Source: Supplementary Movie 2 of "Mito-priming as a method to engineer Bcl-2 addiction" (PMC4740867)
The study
The authors make cultured cell lines that carry a pro-apoptotic and an anti-apoptotic Bcl-2 family protein together, made in equal amounts from one construct through a self-cleaving 2A peptide. They then add BH3 mimetics, small molecules that bind anti-apoptotic Bcl-2 proteins, and follow the cells.

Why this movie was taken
It is part of the first tests of the method. SVEC cells (a mouse endothelial line) stably express eGFP-tBID together with BCL-xL and are treated with 10 µM ABT-737, which targets BCL-2 and BCL-xL. Green is eGFP fused to tBID, so it shows where that protein is. Purple is Annexin V, which binds phosphatidylserine when it is exposed on the outside of a cell and is used here as a viability stain. Single confocal view (Nikon A1R), one frame every 5 min, clock printed from 0 to 85 min. No scale bar; the paper does not say exactly when the drug was added relative to 0 min. No untreated cells are shown.

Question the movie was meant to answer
Do cell viability, cell shape and the green signal change during ABT-737 treatment, and if so when, and in how many of the cells?

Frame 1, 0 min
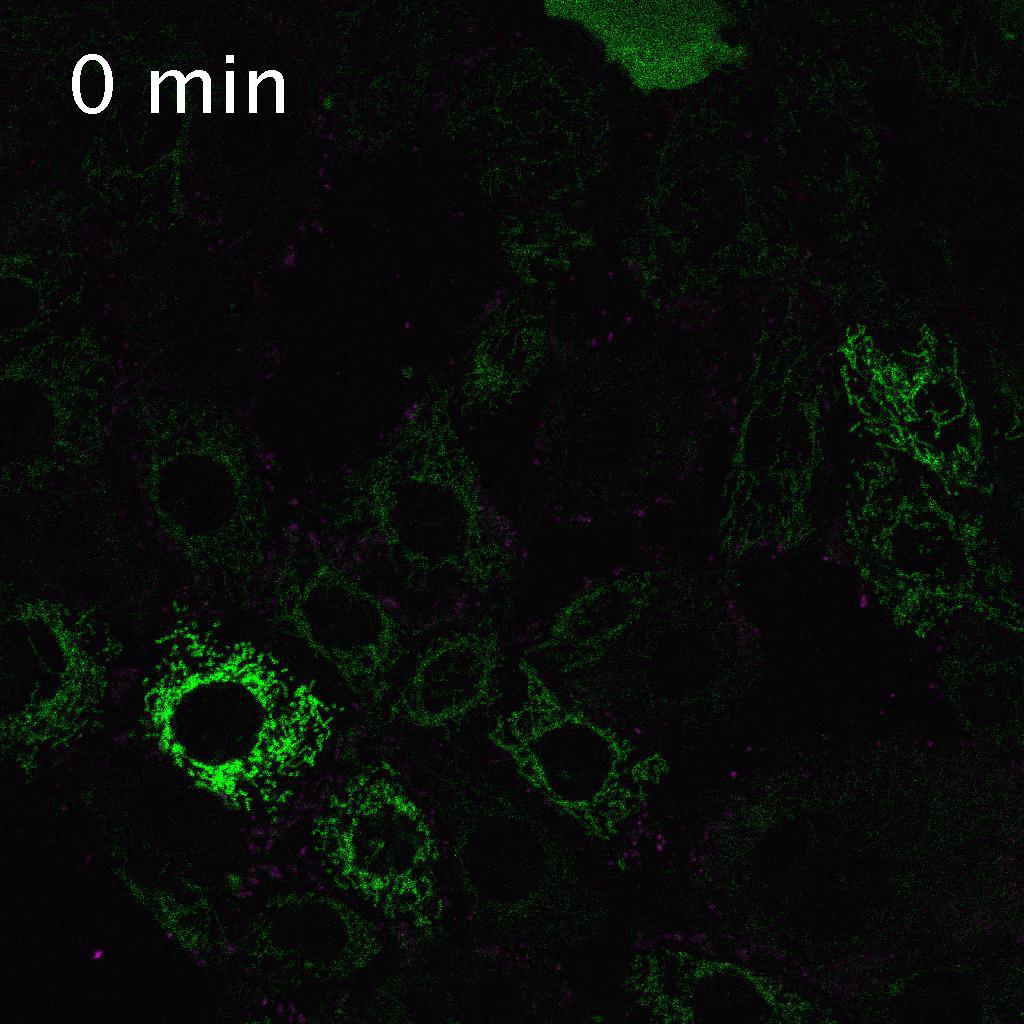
These endothelial cells are being held alive by a balance on their mitochondria: tBID can activate BAX and BAK, which permeabilise the outer membrane, while co-expressed BCL-xL restrains tBID and the effectors it activates. The 2A construct makes the two in equal amounts within each cell, so cells can differ in dose while keeping a similar ratio. ABT-737 occupies BCL-xL's BH3-binding groove. If that frees enough tBID, BAX or BAK, cytochrome c should escape, caspases should fire, and the cells should shrink and expose phosphatidylserine.

At the first time point the balance appears to hold. eGFP-tBID sits on threads and short rods around dark nuclei, the pattern expected of mitochondria, and most cells are still spread. Expression varies widely, from one very bright cell to barely detectable neighbours. Mitochondria are long and networked in some cells but shorter in the brightest one, which could reflect its tBID load, early drug action or ordinary variation. One cell at the field's edge has diffuse signal instead, perhaps from eGFP separated from tBID or tBID not bound to mitochondria. Annexin V is faint but not random: its sparse puncta already lie mainly along borders between cells, as expected of membrane fragments or small exposed patches there, though it rings no cell. Because drug timing is unknown, this may not be a pre-drug baseline.

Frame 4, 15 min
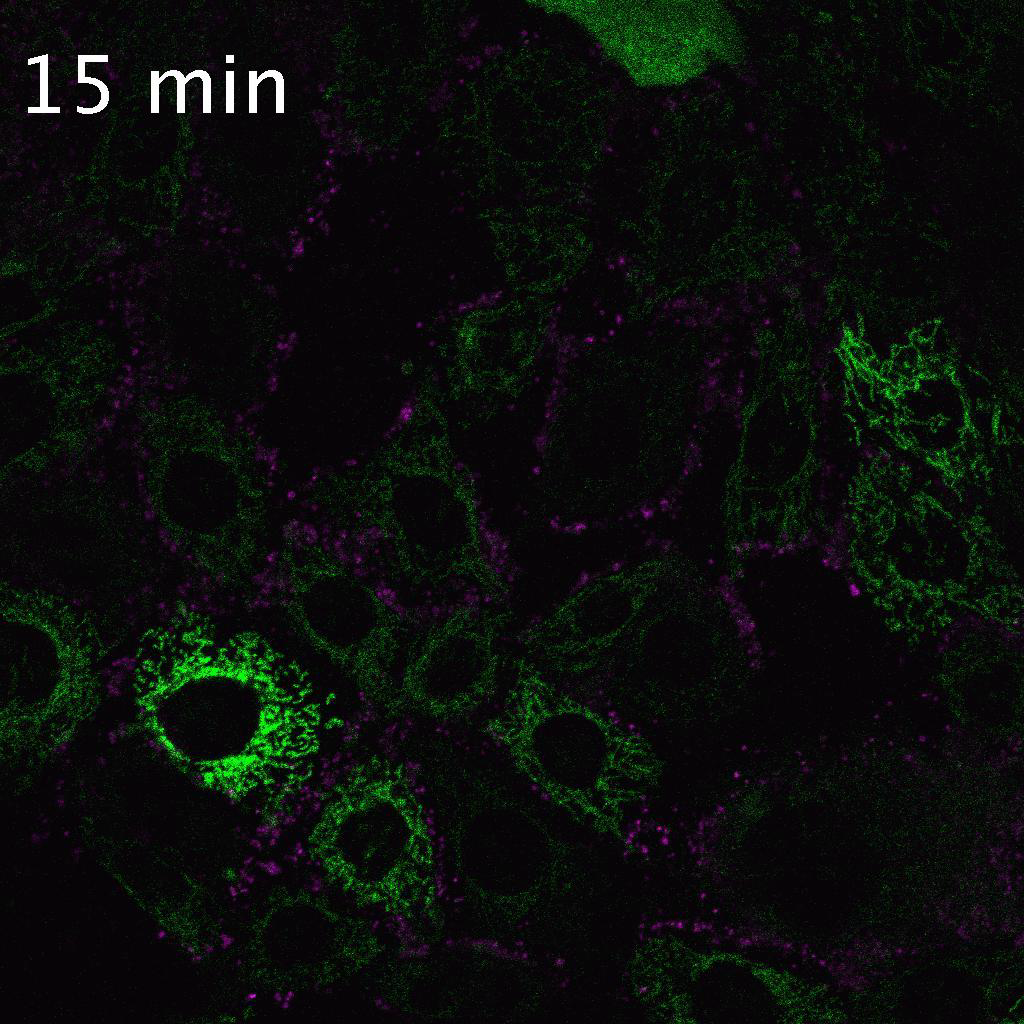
Mitochondria still appear to hold the balance in these cells, with no visible sign of execution-phase apoptosis. eGFP-tBID stays on threads and rods around intact-looking nuclei, even in the brightest cell, and no cell rounds up, shrinks or blebs. BCL-xL may already be losing its grip, but eGFP-tBID location cannot show BAX/BAK pore formation or cytochrome c release.

Annexin V does change: its labelled area roughly doubles from 0 to 15 min, and puncta now line many cell margins and the borders between neighbours, building up where the first sparse puncta lay. The puncta also border cells with almost no visible eGFP, so they do not simply track tBID dose. They could be early, patchy phosphatidylserine exposure, or Annexin V slowly accumulating on membrane fragments and adhesion remnants at cell edges; a small focus shift could contribute. Without untreated cells, I would not yet count any cell as dying.

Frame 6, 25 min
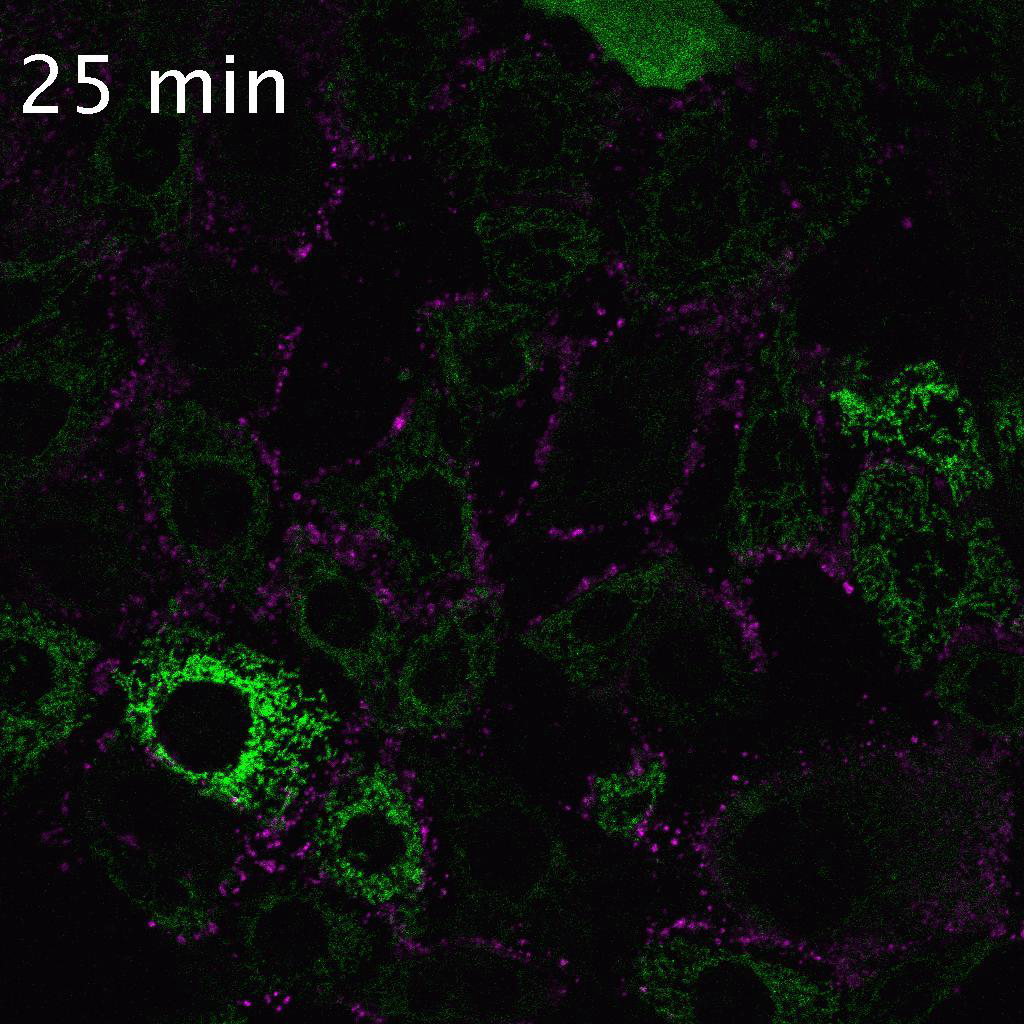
The first two cells visibly give way. A moderately bright cell near the middle of the monolayer is still spread around a round nucleus at 20 min; by 25 min it has collapsed into a small, irregular remnant at one end of its former footprint. In the same interval a very dim cell above the bright edge cell vanishes from its place, leaving a dark gap with no clear remnant. Neighbours stay in plane, so a field-wide focus shift does not explain either loss, though these cells may have partly rounded out of the section. Such abrupt contraction usually needs caspase cleavage of ROCK1, which drives actomyosin (PMC8087448); here that is inferred.

The bright remnant's eGFP-tBID remains granular, probably still on mitochondria. Annexin V puncta border it without outlining it, and many were there beforehand, so shrinkage precedes any strong phosphatidylserine exposure.

Mitochondria also shorten in cells that are still standing: a bright edge cell's long threads become short and clumped as it pulls in, and those of the brightest cell's neighbour shorten with little loss of area. In other cells, apoptotic fragmentation follows completed BAX recruitment (PMC6851089), so BAX/BAK activation is a likely cause. The brightest cell shows no such shortening and stays spread, so tBID dose alone does not set the order of death.

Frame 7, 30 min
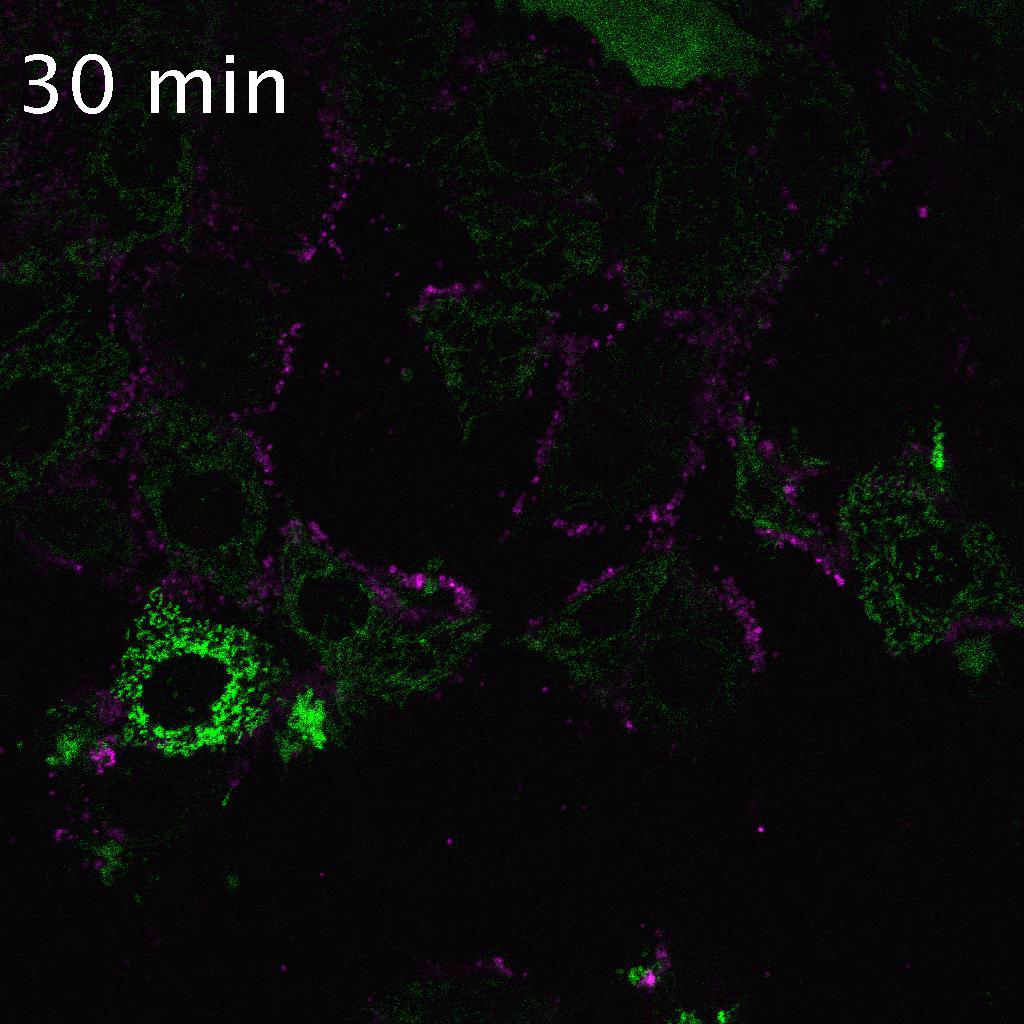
Death now spreads from the first two cells to much of the monolayer: about ten more collapse within five minutes, emptying most of the lower field. The brightest cell's neighbour shrinks to a compact clump, and the edge cell whose mitochondria clumped at 25 min is now a thin sliver, so mitochondrial change preceded collapse in both. Dim cells go too. Such near-synchrony fits matched tBID:BCL-xL ratios giving similar drug thresholds, with abrupt BAX/BAK permeabilisation and caspase-driven contraction; cells tearing free may also drag neighbours.

The brightest cell begins to contract: its dark nuclear area drops by nearly a third and its mitochondria become shorter, separate pieces, yet it keeps its form. The diffuse-eGFP cell stays spread, perhaps because its tBID is not on mitochondria, but one cell cannot show this. Among the cells lost is a very broad, dim one with fine-grained eGFP and no resolved threads, so lack of a clear mitochondrial pattern does not by itself mark a survivor.

Annexin V-labelled area falls by about 40% as the lost cells take their bordering puncta with them, while surviving borders keep theirs and bright label gathers beside remnants. Cells rounding or detaching out of the section could therefore hide later phosphatidylserine exposure.

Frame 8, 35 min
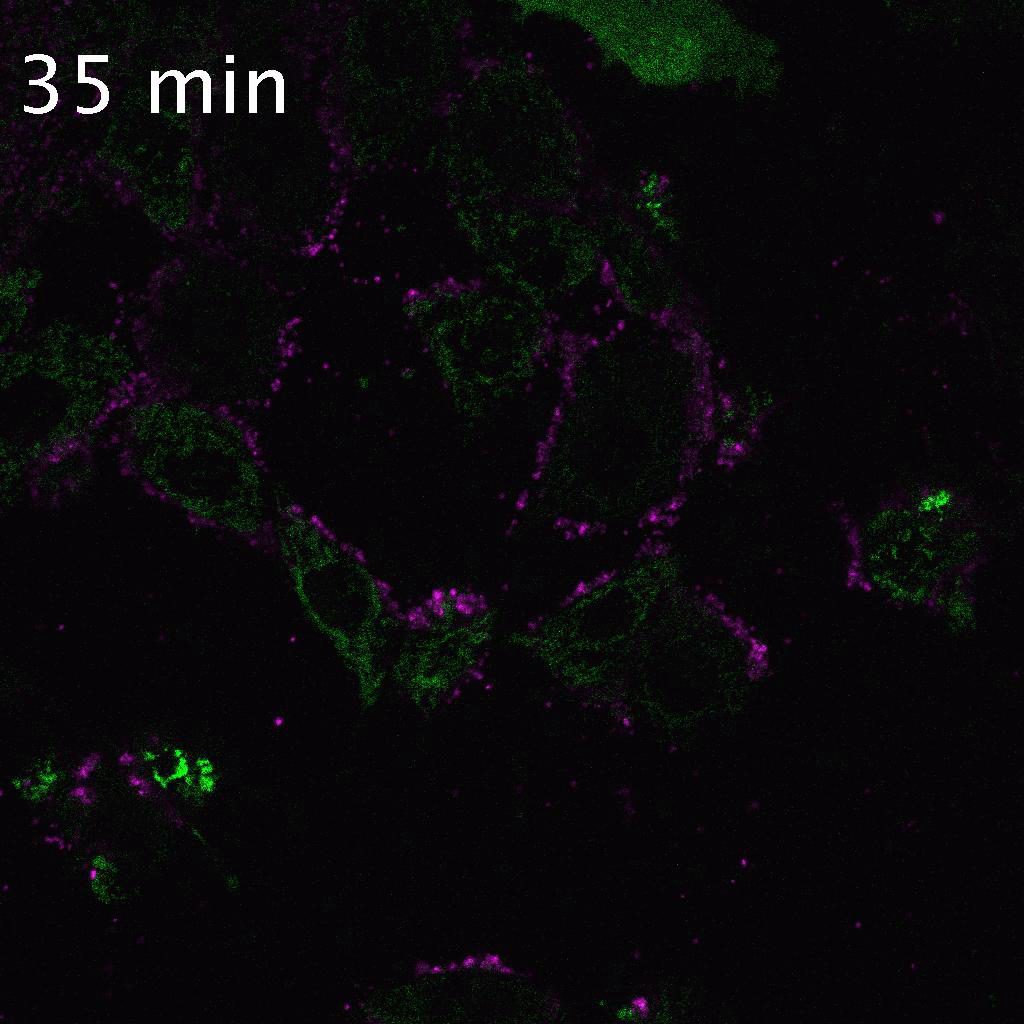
The apoptotic wave now takes the brightest cell. At 30 min it still had its form, with short, separate mitochondria around a clear nucleus; by 35 min it is a small cluster of dense clumps, probably mixed with its collapsed neighbour, on a thin trailing strand that looks like a retraction fibre. The bright cell at the opposite edge shrinks to about 40% of its area. In the brightest cell, mitochondrial fragmentation came together with early contraction five minutes before collapse, as BAX/BAK permeabilisation leading to caspase-driven contractility would predict, though neither is seen directly. The opposite cell weakens a general rule: its mitochondria before shrinking were about as short as at 0 min.

Dim cells in the upper field also disappear, leaving a granular remnant. Survivors bordering the gaps narrow or become spindle-shaped, from early contraction or lost neighbour attachments. Most spread survivors are dim, but dim cells die too, so eGFP-tBID level still does not predict fate. The diffuse-eGFP cell remains spread.

Annexin V thickens beside remnants and now lines most of the border of a large dim cell in the upper middle of the monolayer, which is still spread. That suggests phosphatidylserine exposure, or label collecting on its neighbours' debris, before this cell itself contracts.

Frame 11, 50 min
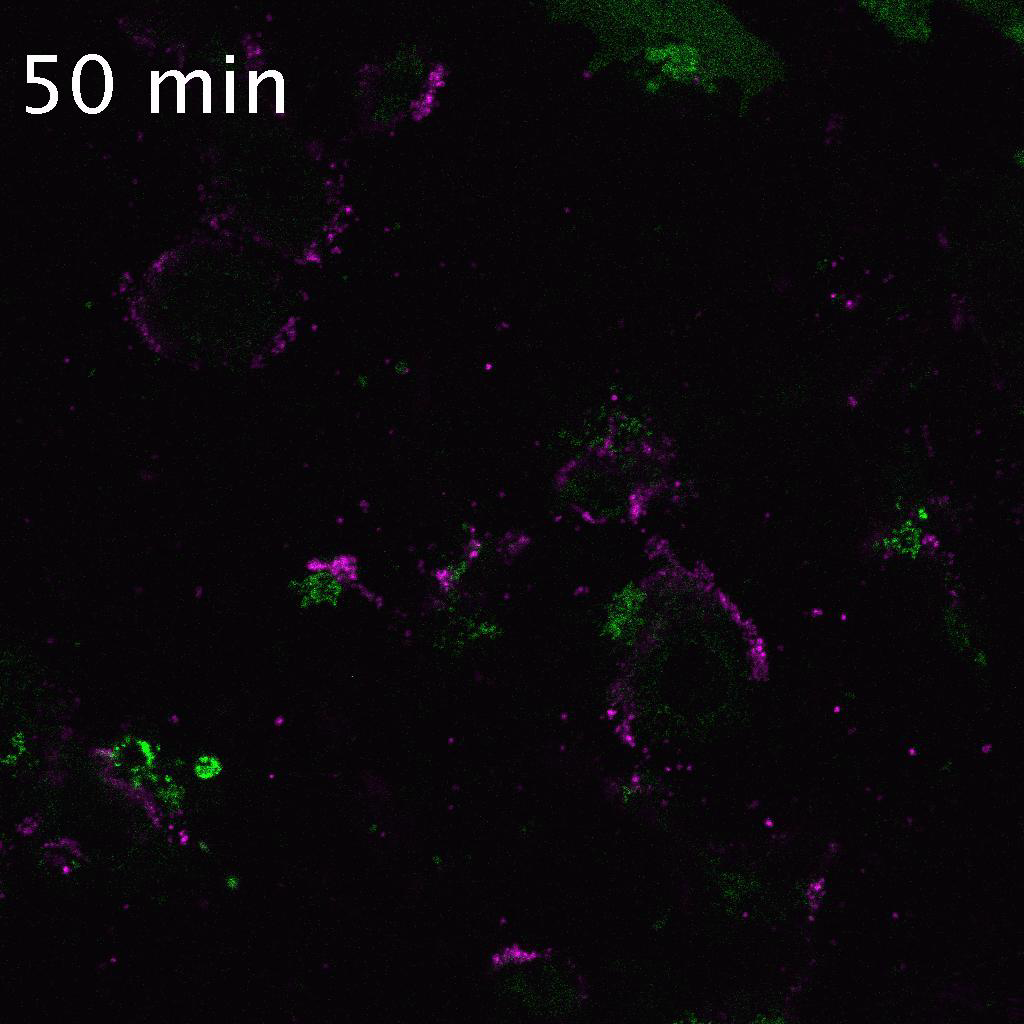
Apoptosis now reaches most of the cells that outlasted the first wave, and their separate collapse times suggest individual thresholds. Around eight cells go by 40 min, clearing much of the upper field: the spindle-shaped cell and its neighbour contract into compact clumps, and the oval cell beside them is gone. The large dim cell in the upper middle, bordered by Annexin V since 35 min, keeps its form through 45 min, then shrinks to a fraction of its area by 50 min, while a second large dim cell below it stays spread. A dim patch at the lower edge narrows to about half its width but keeps a rounded outline, either a partial contraction or the loss of one of two cells. The eGFP-tBID cells still spread are very dim, but equally dim cells died by 35 min, so low tBID does not guarantee delay.

Annexin V gathers into bright caps beside the clumps. This fits phosphatidylserine exposure on shed or blebbing membrane, though contraction could also concentrate label already there. The brightest cell's remnant now has a separate round eGFP-positive body, probably an apoptotic body.

The diffuse-eGFP cell is not wholly unaffected: its visible area shrinks by about a fifth, and rounded lobes bright with eGFP appear over its body. They could be its own blebs or a collapsed neighbour lying on it. Similar diffuse cells appear at the nearby edge.

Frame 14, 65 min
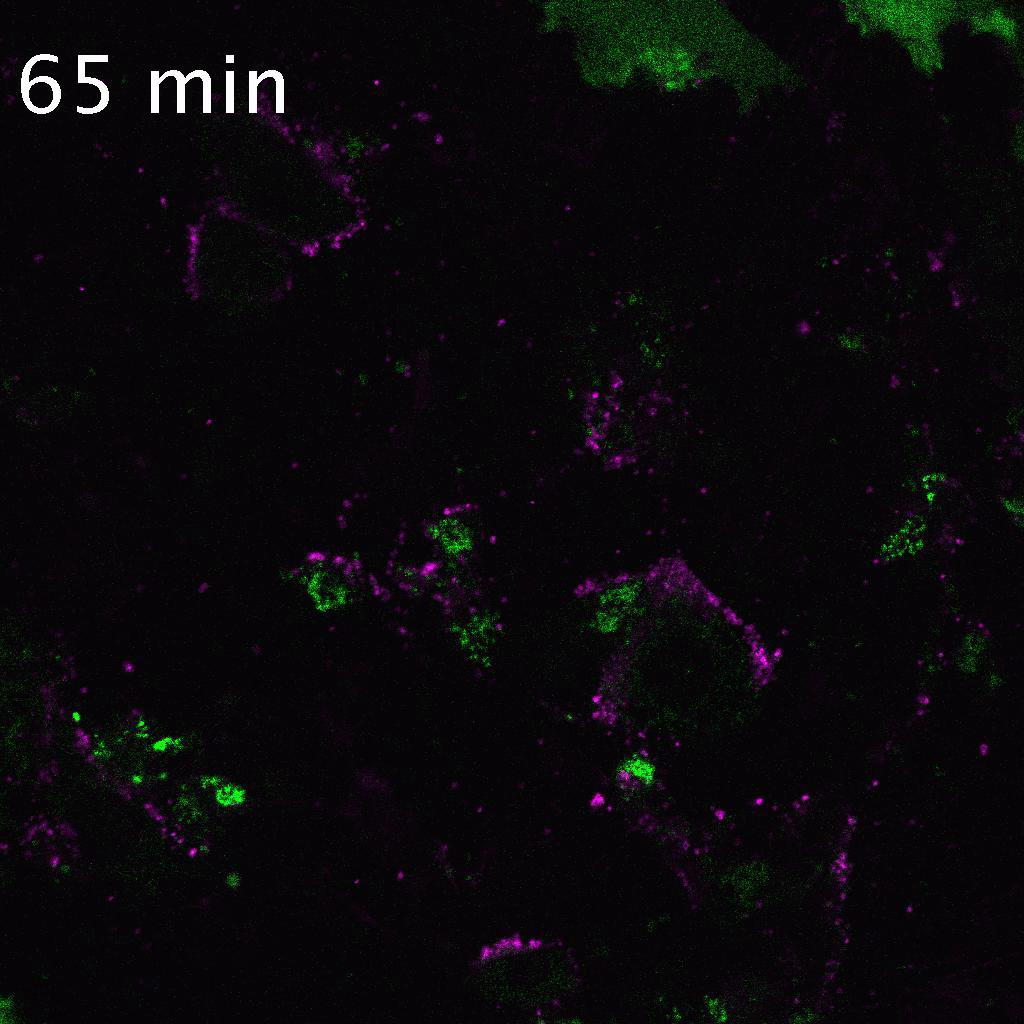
The main wave of apoptosis is largely over, and the collapsed cells are now breaking down. The brightest cell's remnant is a compact ring at 50 to 55 min and appears as several dense pieces by 60 to 65 min, consistent with apoptotic body formation or with a different section through one clump. Other remnants round up with granular eGFP-tBID around a dark centre, possibly a condensed nucleus, so tBID probably stays on clustered mitochondria rather than spreading into cytosol. The dim cell that shrank at 50 min loses its outline and becomes scattered Annexin V puncta.

Annexin V remains patchy on remnants, and one bright cap breaks up, yet puncta line much of the outlines of two touching dim cells that are still spread at 60 min. Border label therefore comes before contraction here, and contraction remains the clearer death readout.

The eGFP-tBID cells still standing are barely detectable, which allows a tBID dose effect but does not prove one. One of the touching pair contracts and turns angular between 60 and 65 min; it may be a late responder. The diffuse-eGFP cell regains visible area and its similar neighbour spreads about threefold into vacated ground, suggesting that ABT-737 is not killing every cell indiscriminately.

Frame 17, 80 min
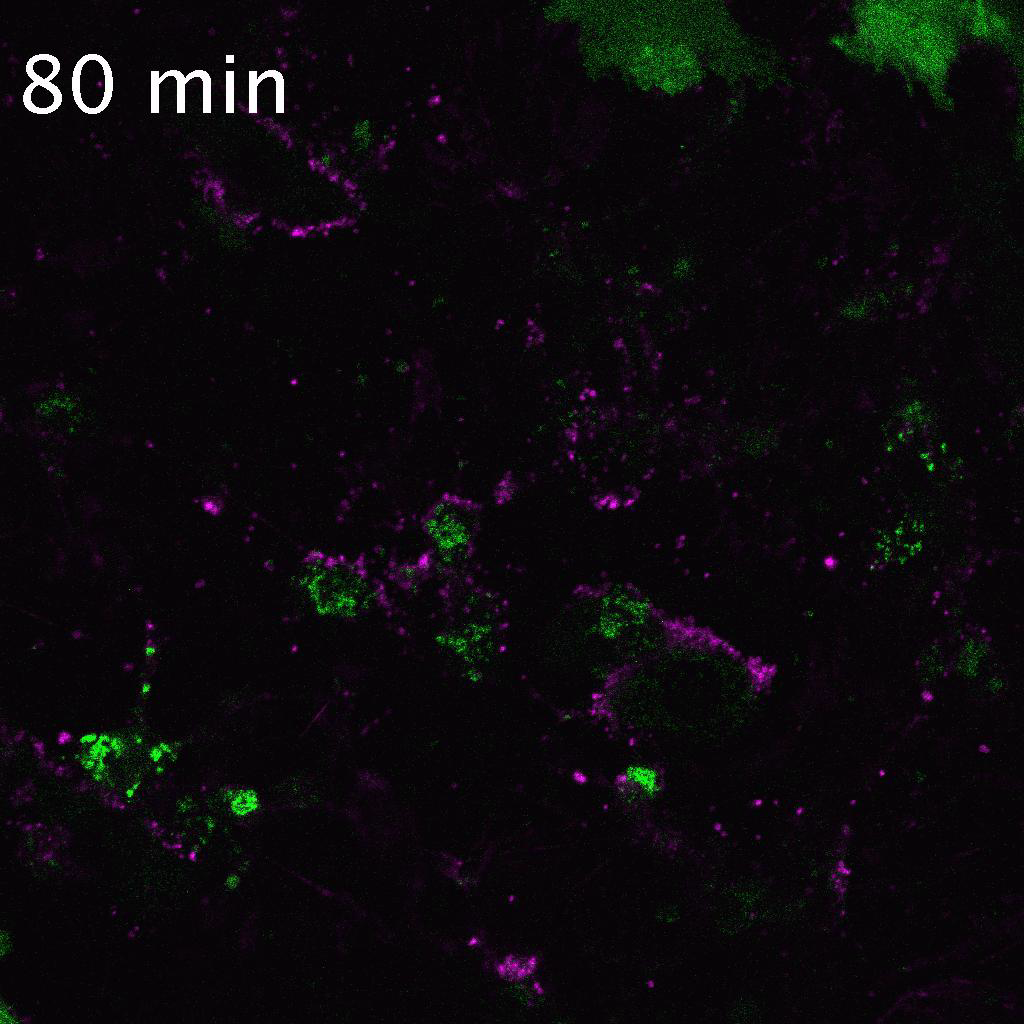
Late responders are now dying one by one, so some cells carrying little eGFP-tBID are delayed rather than spared. The lower cell of the touching pair collapses between 65 and 70 min, leaving only a faint smear beside its partner, which is still outlined but narrower. A dim oval cell at the lower edge loses its form over the same interval, and a compact Annexin V-rich clump lies there from 75 min. The large dim central cell holds until 75 min, then pulls in its upper margin by 80 min, probably beginning contraction. Annexin V thickens along that edge, which could be phosphatidylserine exposure or concentrated label.

Existing remnants keep granular eGFP-tBID and some broaden, perhaps swelling or settling, and the brightest remnant's pieces lie around a dark centre. Faint, straight Annexin V-positive strands also become visible on ground the dead cells left, probably retraction fibres or membrane tracks; a section now closer to the substrate could reveal them and also make remnants look wider.

The diffuse-eGFP cells remain alive in appearance. The first reshapes its ragged edges while the lobes on its body smooth out, and its neighbour spreads to roughly one and a half times its 65 min area, which takes active adhesion and protrusion.

